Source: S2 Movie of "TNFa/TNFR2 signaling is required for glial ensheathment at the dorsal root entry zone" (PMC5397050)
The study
The authors use live imaging in zebrafish, along with mouse genetics, to study how sensory nerves from the dorsal root ganglia (DRG) are assembled at the dorsal root entry zone (DREZ), the place where their central axons cross into the spinal cord, and which signals act between axons and glia.

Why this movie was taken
It is part of the basic description of normal development, with no knockdown or injury stated. A living, anaesthetised Tg(ngn1:egfp);Tg(sox10:eos) embryo was filmed by spinning disc confocal microscopy. GFP (green) marks DRG sensory neurons. Eos marks DRG precursors; it is green until photoconverted to red by repeated light exposure (every 15 min in the caption, 20 min in the methods). Sensory neurons carry both and appear yellow; non-neuronal cells or glia carry Eos only and appear red. Single merged panel. Excerpt of a 24 h recording from 48 to 72 hours post fertilization, one frame every 5 min, played at 10 fps. The exact start of the excerpt, the orientation and the scale are not given, and no clock is printed.

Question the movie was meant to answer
Where are the sox10+ glia relative to the first (pioneer) DRG axon over time, and how do the two behave?

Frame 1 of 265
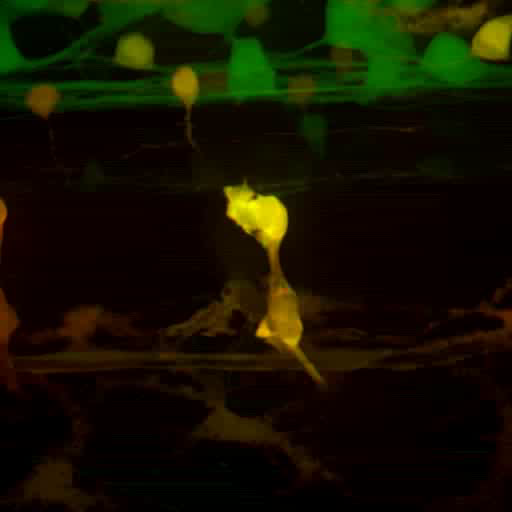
A dorsal root ganglion (DRG) is being assembled beside the spinal cord from neural crest-derived cells. Its sensory neurons each send a peripheral axon toward the body and a central axon dorsally, which must enter the cord at the DREZ and join the dorsal sensory tract. In zebrafish the first central axon pioneers this route. The movie asks whether sox10+ glia lead, accompany or follow it.

The ganglion is still very small, and its central projection is not yet established. A bright pair of closely apposed cells or lobes, probably sensory neurons, is strongly labelled; one is rounded like a soma, while its neighbour bears short, spiky protrusions on the side facing the cord, probably exploratory. No axon visibly bridges the gap to the GFP+ longitudinal tract, where large GFP+ cells are probably Rohon-Beard neurons, which makes that side dorsal. Ventrally, a thin stalk links the pair to a more Eos-weighted, elongated cell with a trailing process, probably a precursor or glial cell along the peripheral path. All these identities are provisional, because incompletely converted Eos adds to the GFP signal and makes any sox10+ cell look neuronal. The Eos+ cells within the cord, some with fine processes, are probably interneurons rather than DRG glia.

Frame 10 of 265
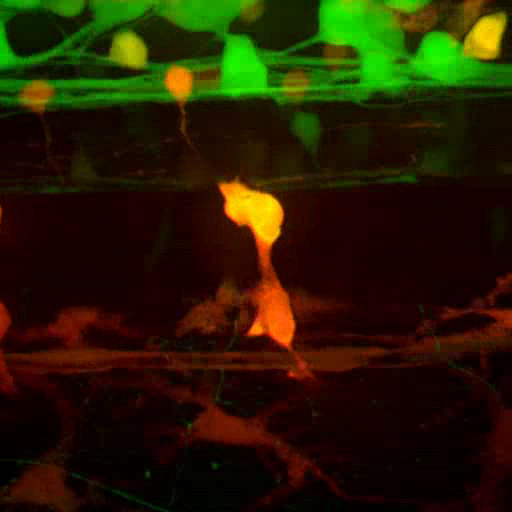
The ganglion's presumed neurons are still exploring rather than extending a central axon. Over about 45 min, the pair's short spikes facing the cord come and go from one 5 min frame to the next, leaving a blunt edge with one pointed corner and a last tiny spike, almost no net advance and no continuous axon to the dorsal tract. Protrusions are probably being extended and withdrawn by actin turnover before one is stabilised.

Further Eos conversion begins to sharpen cell identity. The ventral cell shifts clearly toward converted Eos, which strengthens its reading as a precursor or glial cell. The pair stays stronger in GFP, which fits neurons, but its Eos signal is saturated in places, so this does not settle whether both are neuronal. A collapse of converted Eos in every cell about 15-25 min in is an acquisition gap, not a biological change. The ventral cell stays ventral of the pair, joined by the stalk, so no sox10+ cell visibly leads toward the DREZ yet. Its ventral process keeps nearly its length but gains a small, spread tip, suggesting probing of the peripheral path.

A neighbouring faint sox10+ cell has drawn in its long, ragged extensions and become more compact; its type is uncertain.

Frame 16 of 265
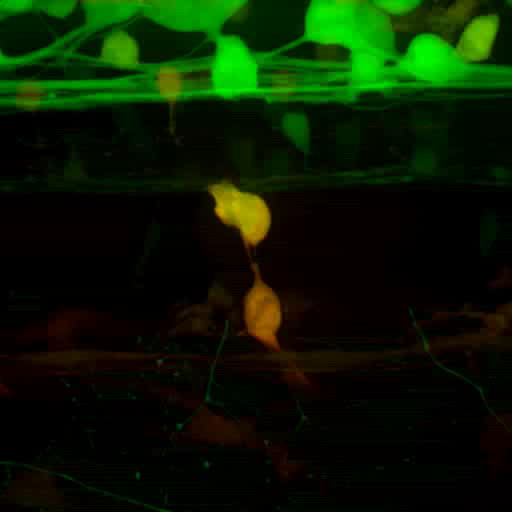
The ventral sox10+ cell is rounding up and loosening its broad connection to the neurons, while the central axon is still not under way. Over 30 min the cell withdraws its short side protrusion and changes from an angular wedge to a smooth oval. The stalk joining it to the neuronal pair narrows steadily, ending as fine strands. This probably reflects cortical contraction and loss of protrusions and adhesion. Rounding before division is another possibility, since DRG precursors are known to divide, but no division is visible. The cell keeps its ventral process, so it remains anchored along the peripheral path.

The neurons hold their blunt dorsal protrusion in place with no clear advance, and no sox10+ cell moves ahead of them toward the DREZ.

Converted Eos drops abruptly in every cell in the last frame, which is probably an acquisition change, so the ventral cell's more neuron-like signal is not evidence of a change in fate.

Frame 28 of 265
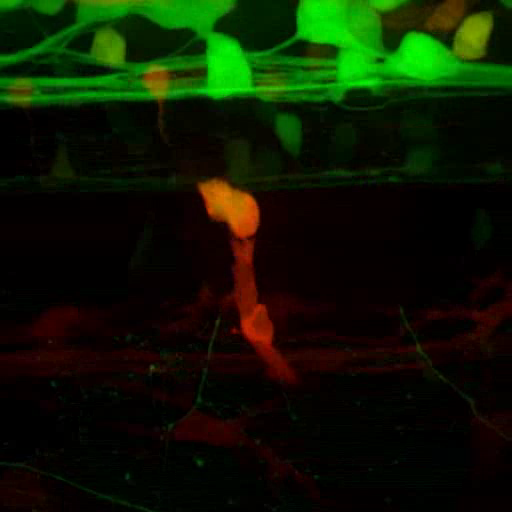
The ventral sox10+ cell divides, and one daughter quickly rebuilds the contact with the neurons. Over the first 20 min or so the cell pulls in its last dorsal strands and becomes fully separate, while keeping its ventral process. Only 5 min after its last appearance as a single rounded body, two apposed cells lie along the dorsoventral path. The earlier rounding is therefore best read as mitotic rounding rather than lasting detachment, although chromosomes are unlabelled.

Within the next 20 min the dorsal daughter stretches into a column whose forked tip reaches the neurons' ventral face, probably by actin-driven spreading and renewed adhesion. Its sibling stays compact, next to the ventral process. Both look Eos-weighted with little GFP, fitting precursors or glia; their fates remain open.

Converted Eos rises in all these cells, so the neurons' shift is not a fate change. They keep their blunt dorsal protrusion without a visible central axon, and no sox10+ cell has passed them toward the DREZ.

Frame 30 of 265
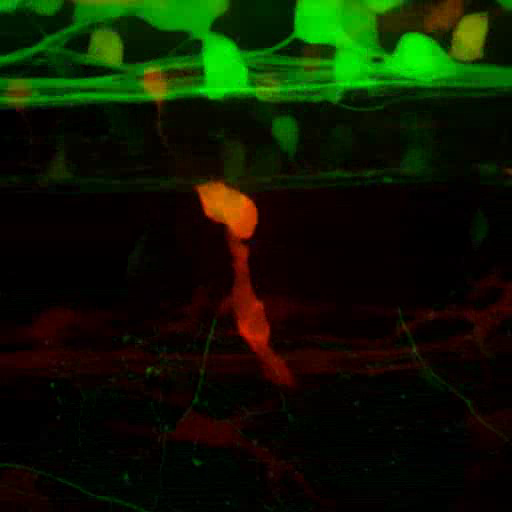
The dorsal daughter is remodelling its new contact with the neurons, and the two daughters are settling into a tightly packed chain. Within 10 minutes, mostly in the last 5, its broad forked column slims. One prong now runs up against the neurons' ventral flank, while the other stays blunt, with a small gap beneath the rounded soma. Its body bulk now lies further ventrally, beside its sibling, and the border between them is harder to see. This probably reflects selective adhesion of one protrusion while the rest retracts and the daughters respread after division, although overlap in the projection could also hide the border.

The neurons keep the same pointed dorsal corner, without measurable advance or a visible central axon. Their brief shift toward stronger GFP signal reverses within 5 minutes and is shared by other cells, so it is not a change in expression. Sox10+ glial candidates therefore still sit ventral to the neurons, with none leading toward the DREZ.

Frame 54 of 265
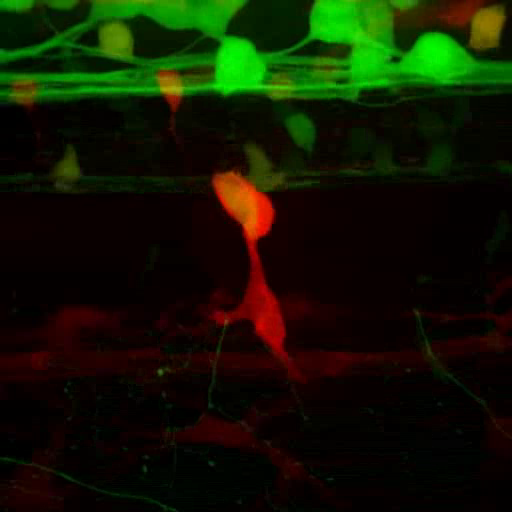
Over two hours the ganglion becomes more elongated and its two upper cells begin to differ, but no central axon forms. One stretches into a smooth spindle that stays GFP-rich, with its blunt tip dorsal and its base tapering ventrally toward the stalk. This suggests an emerging bipolar neuron. The rounded neighbour becomes clearly Eos-weighted within the first 40-50 min and stays so, so my reading of both cells as neurons was too firm; it may be a precursor, a glial cell or a less mature neuron. The spindle's tip shifts only slightly dorsally and overlaps the cord's ventral edge in projection, which does not show entry.

Below, the sox10+ daughters close the gap to the upper pair and their slender bridge persists, although their mutual border is no longer resolved. They also extend a lasting lateral branch, probably by actin-driven exploration, while keeping the ventral process. No ventral sox10+ cell has moved ahead of the upper pair toward the DREZ.

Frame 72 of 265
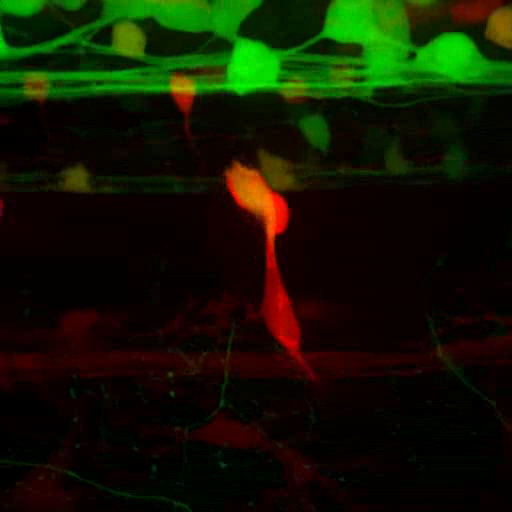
The GFP-rich upper cell is becoming more clearly a bipolar neuron. Its ventral taper narrows into a process, and the GFP-weighted signal now runs beyond the soma into the upper bridge, most clearly in the last 30 min. This is probably an early peripheral process using the sox10+ chain as a substrate. The upper bridge may therefore be partly neuronal, rather than only a daughter-cell prong as I suggested.

At its dorsal end, the blunt tip becomes broader and frayed with short projections. It edges slightly dorsally against the cord, which suggests renewed actin-driven probing, but no axon reaches the dorsal tract. The Eos-weighted neighbour stays rounded against the neuron's ventral flank.

The ventral sox10+ daughters withdraw most of their lateral branch within about 30 min, leaving a flickering wisp, so that branch was exploratory. Their combined outline slims into a spindle along the dorsoventral path, with the ventral process kept. No sox10+ glial candidate leads the neuron toward the DREZ.

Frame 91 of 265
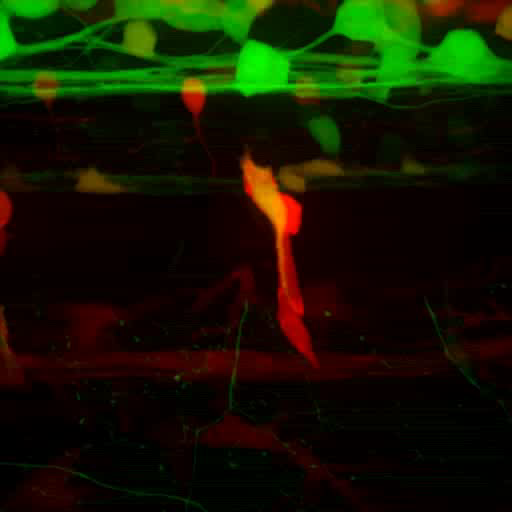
The bipolar neuron now has a distinct peripheral process running ventrally along the sox10+ chain. A thin GFP-weighted strand is traceable below the soma after about 45 min, then strengthens and reaches roughly the daughters' border, where its tip can no longer be resolved. It probably grows by adhesion to these cells, though separation from overlying Eos signal may also be revealing it. The upper bridge thus contains both neurite and glial-candidate membrane.

The daughters send their lateral branch out once more, from about 20 to 40 min, and withdraw it by about 60 min, so it is a repeated probe. Their border is visible again: the dorsal one stretches beside the neurite toward the Eos-weighted neighbour, while its sibling stays compact below with a shortened ventral process.

At the neuron's dorsal end, frayed projections give way to a few horn-like prongs, one of which persists and lengthens modestly as the soma slims. This suggests selective stabilisation of one protrusion, perhaps an incipient central axon, but a clear gap to the dorsal tract remains and no sox10+ cell precedes the neuron.

Just inside the cord's ventral edge, a sox10+ body beside the neuron becomes notched and in the last 15 min resolves into two cells, one sliding away along the cord. This is probably a division, though two overlapping cells could also be parting.

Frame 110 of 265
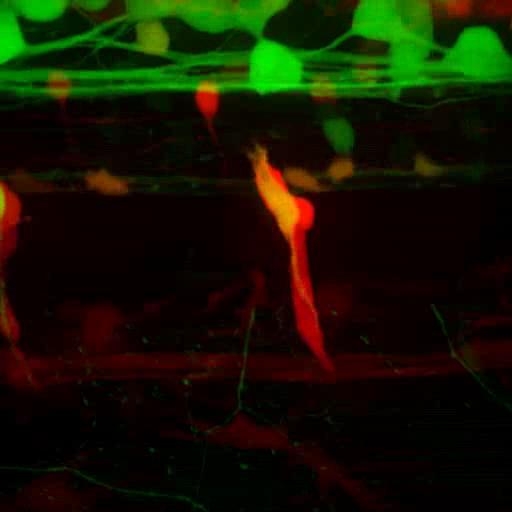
The neuron's peripheral process is advancing ventrally by trial and error along the sox10+ chain. Its GFP-weighted tip passes the daughters' border after about 50 min, then appears briefly forked and blunter near that level. In the last 15 min a thin strand can be traced again, well down the flank of the ventral daughter. This fits a growth cone that tests and withdraws branches while using these cells as a substrate, although Eos overlap could hide the finest tip. The daughters themselves draw into one smooth spindle and their border is again hard to see.

Dorsally, the horn-like prongs consolidate into a narrower, tapered end bearing short, changing filopodia-like spikes. It gains almost no ground toward the dorsal tract, so no central axon has formed.

Eos-weighted margins flank the neuron's dorsal half, clearer on one side from about 50 min. They may belong to a sox10+ cell behind it, so my statement that none lies dorsally was too firm, but none extends past the neuron's tip. The rounded neighbour stays ventral.

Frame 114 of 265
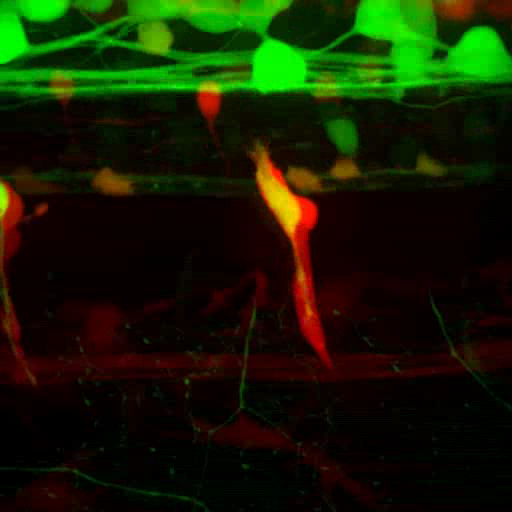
The peripheral process is consolidating rather than advancing. Over 20 min its GFP-weighted strand becomes thicker and easier to follow along the sox10+ daughters, but its end stays beside the ventral daughter. That end looks blunter and slightly swollen, as a pausing growth cone would, although GFP-weighted signal rises in every neuron in the last frame, including those in the cord, so part of the apparent thickening is acquisition.

The neuron's dorsal end keeps remodelling: a short tuft opens into small, forked spikes with no net gain toward the dorsal tract, probably through rapid actin turnover. Eos-weighted margins persist on both sides of its dorsal half, strengthening the idea of a closely apposed sox10+ cell, yet none passes the tip.

In the neighbouring ganglion, an Eos+ cell extends a thin lateral protrusion that ends in a bulb, mostly in the last 10 min. This suggests that exploratory probing by these cells is not peculiar to one ganglion.

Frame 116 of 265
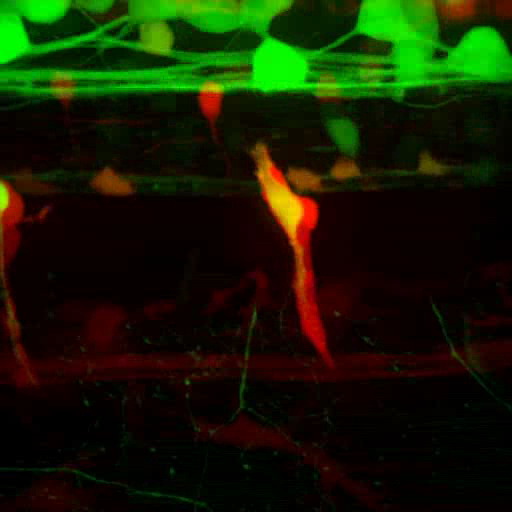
The peripheral process is remodelling in place rather than advancing. Over 10 min its proximal part, just below the soma, becomes thicker and slightly knobbly, while the GFP-weighted strand along the ventral daughter fades and its swollen end can no longer be picked out. This could mean partial withdrawal or a shift of cytoplasm toward the soma. However, the neighbouring ganglion's process also looks less GFP-weighted, so overlying Eos could be hiding the tip. GFP dips in all neurons midway and largely recovers, so that dip is not biological.

Dorsally, the neuron draws most of its fine spikes back into a blunter tip, with no gain toward the dorsal tract, as expected of short-lived filopodia. The Eos-weighted margins still flank it without passing the tip.

In the neighbouring ganglion, the Eos+ cell's bulb gives way to an irregular, apparently branched end reaching slightly further, which supports active exploration over a matter of minutes.

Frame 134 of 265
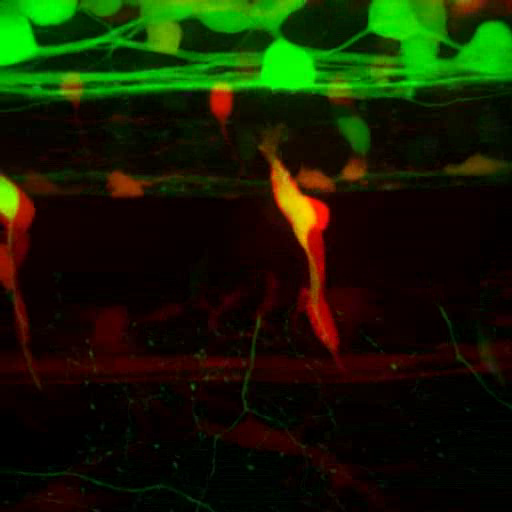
The neuron is probably launching its pioneer central axon. Over the first 30-45 min its blunt dorsal end narrows, and in the second half of the interval a faint, ragged fan spreads beyond that neck and persists, as an actin-rich growth cone would. It carries both GFP and Eos, as neuronal membrane should, and closes roughly a third of the remaining distance to the dorsal tract. This is the first clear net dorsal gain, though overlap with the cord does not show entry. The Eos-weighted margins stay behind, alongside the soma and neck, so no sox10+ cell visibly leads the fan.

The peripheral process is traceable again, now close to the ventral daughter's lower end, so its earlier fading was not lasting withdrawal. That daughter becomes distinct from its sibling and, in the last 30 min, puts out a short side protrusion.

In the neighbouring ganglion, the Eos+ cell's branched protrusion disappears within about 30 min, so it was exploratory.

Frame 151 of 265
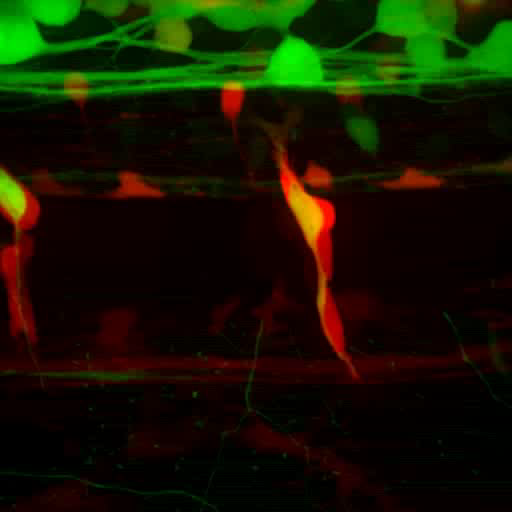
The neuron's central growth cone is exploring along two routes while the sox10+ cell beside it begins to follow. The ragged fan keeps its slender neck, and after about 45 min it resolves into a Y whose arms diverge along the cord's long axis. One arm ends slightly closer to the dorsal tract, but a gap remains. This is probably branch testing at the DREZ, and the Y's persistence strengthens the reading of an incipient pioneer axon.

In the last 15-30 min, an Eos-weighted margin thickens and reaches the neck's base but stays well behind the fork. This suggests glial advance along the neuron, though rising Eos conversion may contribute.

The peripheral process becomes a thick GFP-weighted strand at the narrowed junction between the daughters, and from about 30-40 min it can be followed along the whole ventral daughter to the longitudinal Eos+ band, probably the lateral line nerve. A short spur near this end is withdrawn within 10-20 min, as a growth cone testing its surroundings would do. The ventral daughter has retracted its own side protrusion.

At the cord's ventral edge, one sox10+ cell leaves its position and a similar cell appears further along, stretched and then compact. This is probably migration, perhaps by an oligodendrocyte precursor.

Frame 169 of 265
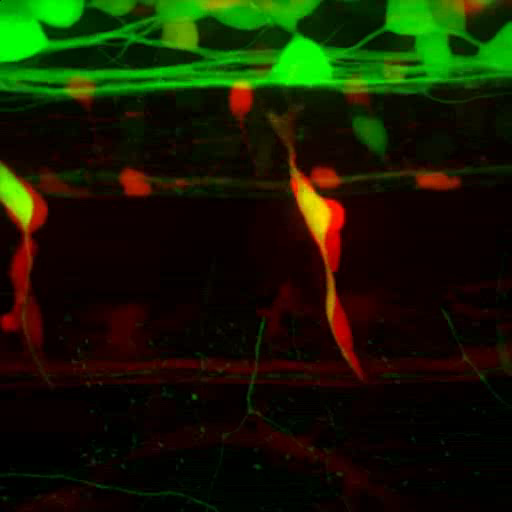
The pioneer central growth cone begins to touch its target region with fine protrusions, while the sox10+ cell behind it makes a brief probe rather than a lasting advance. Over the first 45 min one arm of the Y lengthens until its tip lies against a sox10+ cell body just below the dorsal tract. From about 10 to 30 min a fine strand also appears to bridge the other arm and the tract, and something similar returns at about 60-70 min; these are probably filopodia making short-lived contact. The shorter arm fades, re-forms after about 50 min, and by the end both arms draw back into a compact, webbed fan with short dorsal spikes. A gap to the tract is then visible again, so the contact is not yet stable and entry is not shown.

Between about 30 and 60 min, Eos-weighted material appears partway up the thinning neck as a narrow margin and a small knob, then recedes to the neck's base. The axon still leads.

The peripheral process persists along the ventral daughter. In the neighbouring ganglion an Eos+ cell at the chain's lower end parts from it as a rounded lobe from about 45 min. A short GFP+ segment travels along the lateral line band past both ganglia, probably a growing axon or a migrating cell. The sox10+ cells at the cord's ventral edge become compact.

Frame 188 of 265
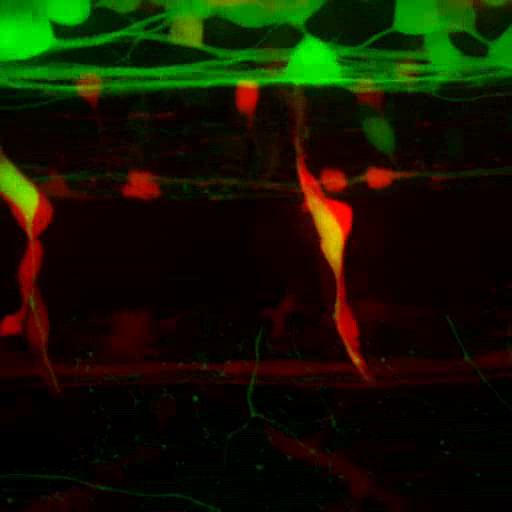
The pioneer central axon reaches the dorsal tract at the level of the DREZ on a broad front, and a sox10+ cell now follows behind it. The webbed growth cone extends dorsally, and after about 60 min its widened tip meets the tract. It then narrows into a column that stays in contact, probably as side protrusions are withdrawn and one path is stabilised. Contact in projection does not yet prove entry into the cord.

Eos-weighted material spreads from the margin at the neck's base and covers about half of the axon, lasting longer than the earlier brief probe. This supports glial following rather than leading, although the thin neck's own Eos may contribute.

Meanwhile the GFP-rich soma moves ventrally by about a fifth of the distance between the cord's ventral edge and the tract, leaving an Eos-weighted wedge above it. The movement begins within the first 15-30 min, before the axon's broad contact, so that contact cannot be its first trigger. The dorsal daughter of the early division, until now stretched below the Eos-weighted neighbour, shortens dorsally until the two can no longer be told apart, and the thick part of the peripheral process thins.

At the cord's ventral edge, a sox10+ cell sends a leading process toward the axon, moves its body along it and retracts its rear. This is clear migration, probably by an oligodendrocyte precursor.

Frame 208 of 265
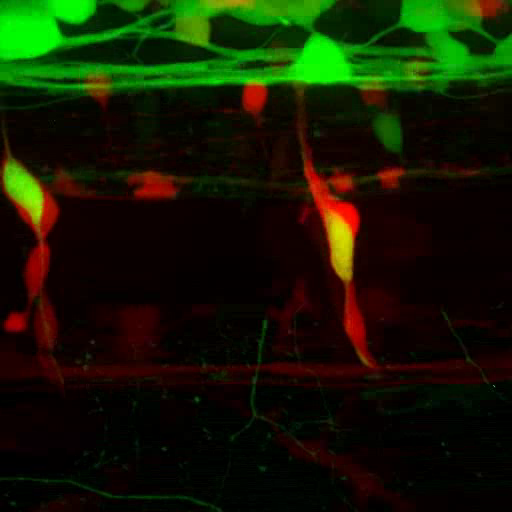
The pioneer axon holds its contact with the dorsal tract, while sox10+ glial candidates gather around its base instead of advancing to the DREZ. Over 100 min the axon remains a narrow column, supporting stabilised contact, but no branch can be resolved within the tract, so entry remains unproven. Strong Eos signal still ends partway along the axon, so the glial following I described has paused.

The GFP-rich soma moves further ventrally for about 45 min and then stops, and its base becomes blunter. The Eos-weighted neighbour now covers its dorsal flank and merges with the broadened wedge at the axon's base, beginning to place glial-candidate membrane between soma and cord. In the last 15-30 min fine Eos+ spikes project sideways from this region, probably actin-based probing. A brief bulge on the soma is withdrawn within about 15-20 min.

The bridge below the soma shortens, with the peripheral process still traceable to its ventral end, where its tip swells briefly. At the cord's edge, the nearer of the two sox10+ cells comes to touch the wedge at the axon's base in projection, so part of the Eos signal there may belong to a cord cell; the other stays close by.

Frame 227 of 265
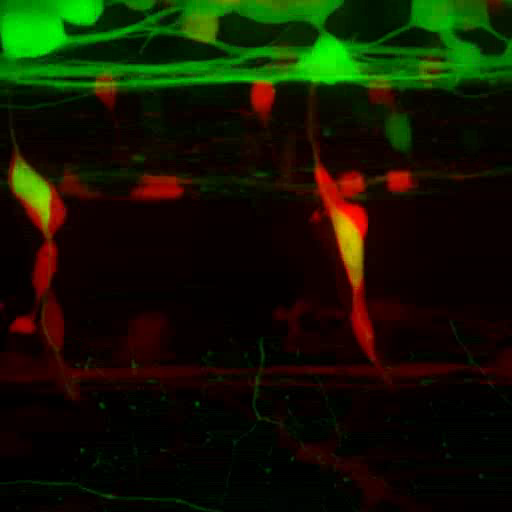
The pioneer axon keeps its contact with the dorsal tract while the sox10+ glial candidates draw back slightly and settle at its base. The axon persists over 95 min as a thin, dimly labelled column, consistent with a stabilised connection, though no branch within the tract proves entry. Early on, strong Eos signal tapers up the axon; after about 45 min it ends in a blunter, sharper front just dorsal to the cord's ventral edge. The glial following I described has therefore partly reversed, perhaps because this cell withdrew its leading protrusion. Its fine side spikes keep changing without extending.

The neuron's soma holds its distance from the cord and reshapes from a blunt oblong to a ventrally tapered teardrop, mostly after 45 min, capped and flanked by Eos-weighted membrane.

Ventrally, the GFP-weighted tip of the peripheral process swells into a bulb at the longitudinal Eos+ band after about 20-30 min, then thins to a fainter process across the band, as a growth cone pausing and moving on at this crossing might do. The sox10+ cells at the cord's edge hold position, the nearer one now continuous with the wedge in projection.

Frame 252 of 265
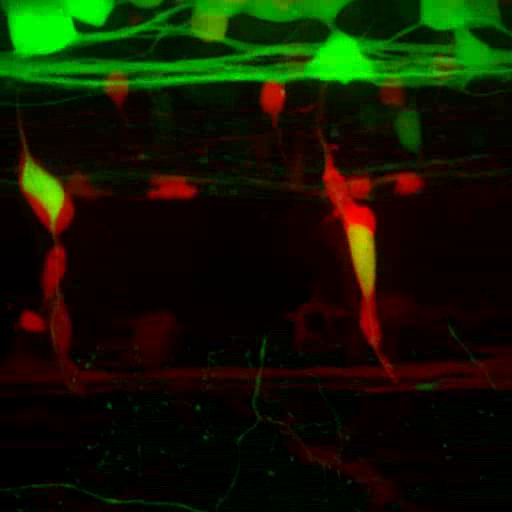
The sensory neuron's soma moves away from the cord again while keeping its pioneer axon attached, and sox10+ glial candidates fill the space left behind. Over 125 min the soma shifts ventrally by about a tenth of the distance between the cord's ventral edge and the tract. The Eos-weighted neighbour, earlier on its flank, now caps its dorsal end with a flatter border. From about 60 min a thin GFP-weighted strand is easier to follow across the Eos wedge between soma and free axon. This is probably the proximal axon, lengthening as the soma recedes and being contacted or partly enclosed by these cells, though projection cannot show wrapping.

The axon's distal part remains a dim column meeting the dorsal tract, still without a resolvable branch. The wedge's front stays near the axon's base; a small, ragged tip and side spike in the last 20 min suggest renewed probing, not sustained advance.

In the neighbouring ganglion, a GFP-rich neuron also has an axon running up to the dorsal tract, but its soma stays beside the cord's edge, so the retreat of the soma is not shared. Ventrally, the sox10+ chain shortens between soma and lateral line. The peripheral tips make no clear gain, and the cord-edge sox10+ cells largely hold position.

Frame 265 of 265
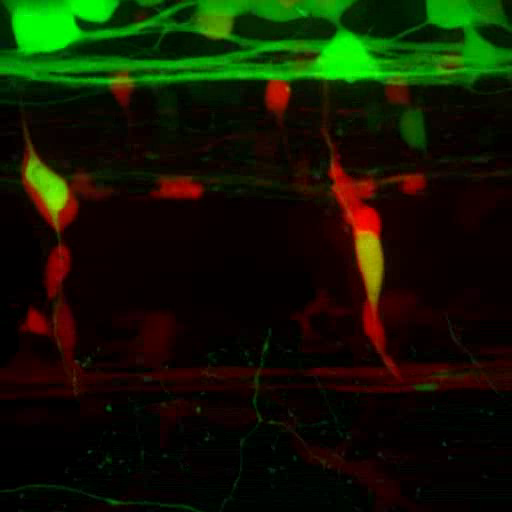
The sensory neuron now has a settled bipolar layout: its pioneer central axon stays in contact with the dorsal tract, and the sox10+ glial candidates stay at the axon's base. Over 65 min the wedge's ragged tip and side spike are withdrawn, mostly in the first 45 min, leaving a smoother taper. The spikes on its flank also shrink. The renewed probing was therefore transient, as expected of filopodia that find no lasting adhesion.

The axon can be followed as one thin strand from the dorsal tract along the Eos+ wedge toward the soma, which strengthens the reading of that strand as the proximal axon. Wrapping and entry into the cord remain unproven. The soma shifts slightly further ventrally and the chain below shortens a little. The cord-edge sox10+ cells hold position.

Across this movie, the neuron's axon reaches the tract first. Sox10+ cells follow only partway, then stop behind it, so no glial cell visibly guides the pioneer to the DREZ.

